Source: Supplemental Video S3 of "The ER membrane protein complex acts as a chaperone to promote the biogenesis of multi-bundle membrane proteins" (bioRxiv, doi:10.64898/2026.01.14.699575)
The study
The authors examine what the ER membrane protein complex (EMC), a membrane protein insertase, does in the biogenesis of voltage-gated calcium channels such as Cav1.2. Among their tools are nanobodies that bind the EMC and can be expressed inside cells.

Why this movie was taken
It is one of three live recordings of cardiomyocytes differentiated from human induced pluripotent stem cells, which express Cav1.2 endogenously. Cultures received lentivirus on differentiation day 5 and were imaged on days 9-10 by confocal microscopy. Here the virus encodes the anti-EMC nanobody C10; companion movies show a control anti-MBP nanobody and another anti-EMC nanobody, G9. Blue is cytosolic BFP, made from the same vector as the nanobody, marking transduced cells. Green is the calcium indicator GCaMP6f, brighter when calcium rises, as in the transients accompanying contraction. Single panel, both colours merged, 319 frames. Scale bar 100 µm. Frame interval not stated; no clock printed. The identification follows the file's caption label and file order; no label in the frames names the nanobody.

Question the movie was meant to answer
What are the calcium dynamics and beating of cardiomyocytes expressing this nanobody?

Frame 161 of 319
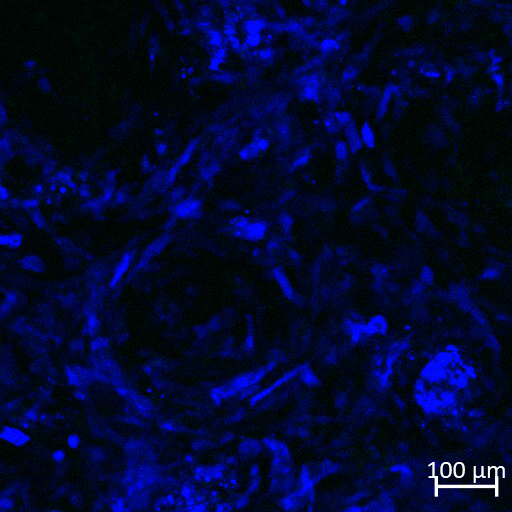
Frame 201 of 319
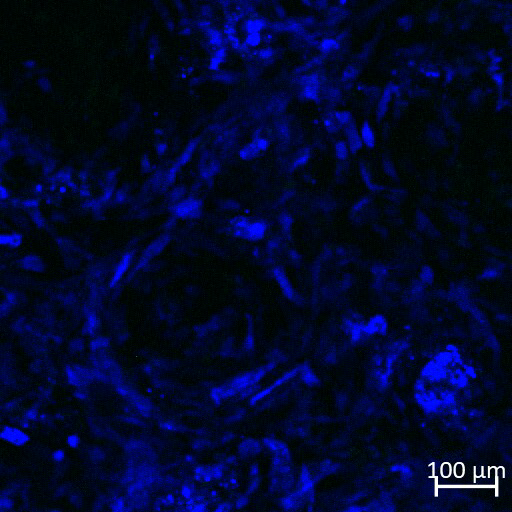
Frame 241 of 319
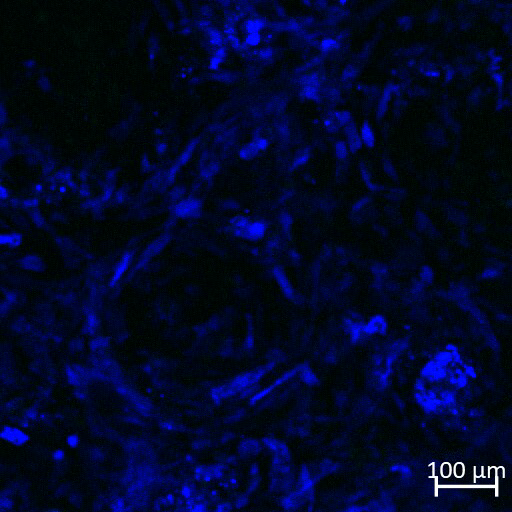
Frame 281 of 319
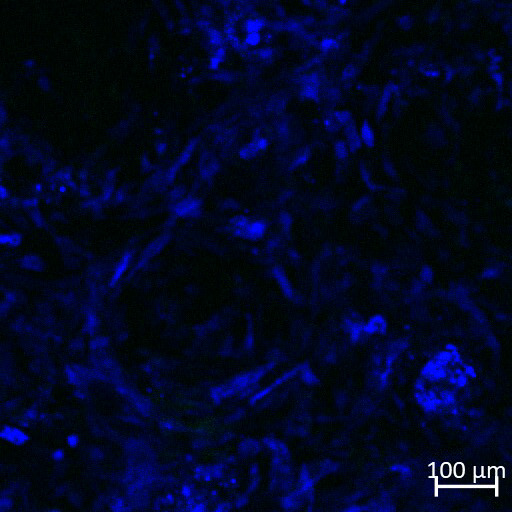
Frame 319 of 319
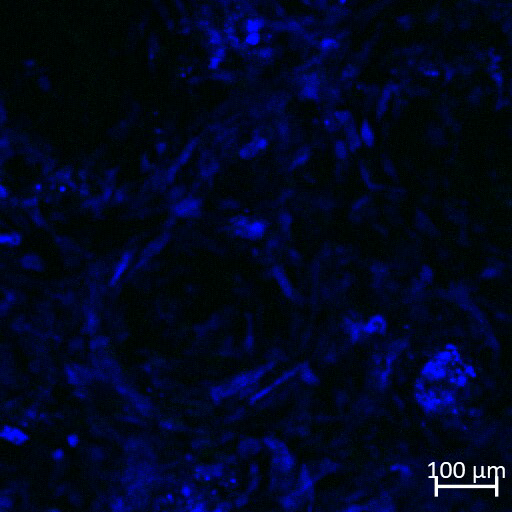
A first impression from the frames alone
A small group enters slow calcium pulsing on a raised baseline after about 265 quiet frames, without moving or recruiting the sheet. Seen: calcium rises faintly in a curved strand near frame 268, jumps in adjoining cells near 279, then peaks near 281, 290 and 301 at similar heights, with a weak fourth rise near 310. It falls only partway between peaks. One adjoining patch stays raised after the main group is nearly back to baseline. No shortening is detected. Established: IP3-driven store cycles and slow automaticity can both pulse, and human iPSC-derived cardiomyocytes have an IP3-releasable store. Inference: a slow foot, then a jump, then regular pulses on a raised baseline looks more like a local oscillator switching on than a weakened beat. It could be a calcium mode uncovered when Cav1.2-driven beating is lost. The missing motion could mean non-cardiomyocytes, immature myofilaments or calcium too low to activate them.

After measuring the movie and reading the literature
Quiet heart-cell patch starts pulsing, each cell separately
In one recording of a heart-cell sheet that has almost stopped beating because a helper of calcium-channel production is blocked, a small patch starts pulsing with calcium late on, one spot fast and its neighbours more slowly, without visible movement and without waking the rest of the sheet.

The deciding tests, namely drugs, voltage, a cell-type marker, replicate fields and a silenced control, cannot be run from these files, so cause and mechanism are untested. What follows concerns one patch in one movie, set against one field each for another anti-EMC nanobody and the control.

Cultures given the anti-EMC nanobody C10 lack most surface Cav1.2, and the paper reports very little GCaMP activity. The patch the first reader saw is real. Nothing passes threshold in frames 235-262, then sites rise up to 25 standard deviations above rest. The image does not move with calcium, while the same method sees control beating, 0.194 against 0.019 px.

The description needs correcting. Neighbouring sites, probably cells, behave differently. A strand starts at 267-268 and gives 12 short pulses about 4.2 frames apart. The core starts at 279 and gives three broad pulses about 10.7 frames apart, staying raised after the first but nearly reaching rest before the third. A bar joins at 288 and stays raised; another site fires once. The foot, jump and raised baseline are largely a sum of these. The patch grows from about 1,300 to 14,700 um2, and 8 of 18 later foci lie near the start. The rest of the field was not silent before: 34 slow events start throughout the movie.

G9 has 84 such events and the control 1. Injected copies of the core event were found in 25 of 25 control trials at full and half size, but 15 of 25 at 0.3 size, and a looser cut-off narrows the counts to 11 control, 21 C10 and 87 G9. Onset rises with distance in 6 of 10 larger C10 events and 13 of 16 in G9, by a measure biased towards that result. A fast pulser occurs in 1 of 34 and 0 of 84 events, and its phase-locking to the core is at chance, so a fast cell igniting slow neighbours is not supported as a rule.

The best reading is sparse asynchronous activity in an immature, non-beating culture. The strand may be a cardiomyocyte near the control beat rate; neighbours may be non-myocytes. The IP3 account is untested, and two opened papers weigh against it alone. Tyser and colleagues described similar oscillations before the first heartbeat and in day-7 ESC cultures. The paper counts residual transients in Fig. 4C-E but shows no such groups, and scores 'beating' by transients, so motionless pulses could be counted.

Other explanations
Not mutually exclusive.
1. Residual cardiomyocyte automaticity in the strand; about 35% for that one site. For: interval 4.2 frames, near the control's 66-69 strong beats in 319 frames, and half-width 1.5 against 1.0-1.1 frames. Against: onset from silence, no detected motion, neighbours not following. Core peaks lie within one frame of strand peaks in 3 of 3 cases, but chance gives that 38% of the time.
2. Non-cardiomyocytes carrying an intercellular calcium wave; about 30%. For: broad pulses, plateaus, local growth, no motion. Against: no marker; the control field shows one such event although it should also contain non-cardiomyocytes.
3. A single local IP3 oscillator switching on (first reader); about 10%. Against: foot and jump are different sites, and the core nearly reaches rest before its third pulse.
4. Light-induced stress; about 8%. For: heavy exposure, as mean blue falls 75.8 to 34.6 and green 13.8 to 6.9. Against: event onsets by thirds are 14/7/13 in C10 and 32/29/23 in G9, no build-up; settings stated identical in control.
5. Field choice or differentiation quality rather than the nanobody explains the control difference; about 35%, cannot be excluded with one field each.
6. Imaging artefact; below 2%. Green rises without blue movement and adjacent sites have different time courses.

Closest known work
Nearest: PMC5059139 (Tyser 2016 eLife; opened in passages). Same: sparse, asynchronous, slow calcium oscillations before beating, variable in rate and duration, slow oscillations in isolated cells of day-7 mouse ESC cardiac cultures, and a speculation that a pacemaker cell entrains neighbours. Differs: mouse, unperturbed, single-cell events. Crescent-stage transients needed NCX1 and L-type channels, not ryanodine/IP3 receptors, which speaks against the IP3 reading. Left as new: only the setting (human iPSC culture with EMC blocked) and one growing patch with mixed rates.
PMC3069979 (opened in passages): hiPSC-cardiomyocytes have an IP3-releasable pool, but 1 uM nifedipine abolished whole-cell transients. It also argues against IP3 oscillation alone.
PMC7434870 (opened in passages): RYR2-null iPSC-cardiomyocytes depend on IP3 receptors; a compensatory mode for a different loss.
PMC7646077 (opened in passages): human W8B2+ cardiac stem cells oscillate through IP3 stores and NCX; of the measured parameters nifedipine lowered only frequency.
PMC9652790 (opened in passages): human cardiac stromal cells oscillate through SOCE and IP3 receptors.
PMC2151640 (Sasse 2007, cited): could not be opened.
PMC12871136: the source preprint, read by DOI.

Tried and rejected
Raised-baseline oscillator in one group: rejected for the core by small-ROI traces, though its first trough stays at +4.9. Strand driving the core: coincidence at chance, 0.38. A fast pulser as a general trigger: 1 of 34 and 0 of 84 events. Shortening: none where control beating is plain. Bleed from the strand: strand-correlated pixels form a compact region, y 396-412, apart from the core. BFP-high cells as source: 11 active sites have blue percentiles 26-64, so transduction of each is not certain. Slow events hidden by beating: injected copies recovered 25 of 25 at full and half size, but 15 of 25 at 0.3 size. Build-up with light: none. Rates in seconds: no frame interval found. EMC loss in cardiomyocytes: only the source preprint matched. Searches on Cav1.2 loss and intercellular waves gave no closer case, on titles and abstracts.

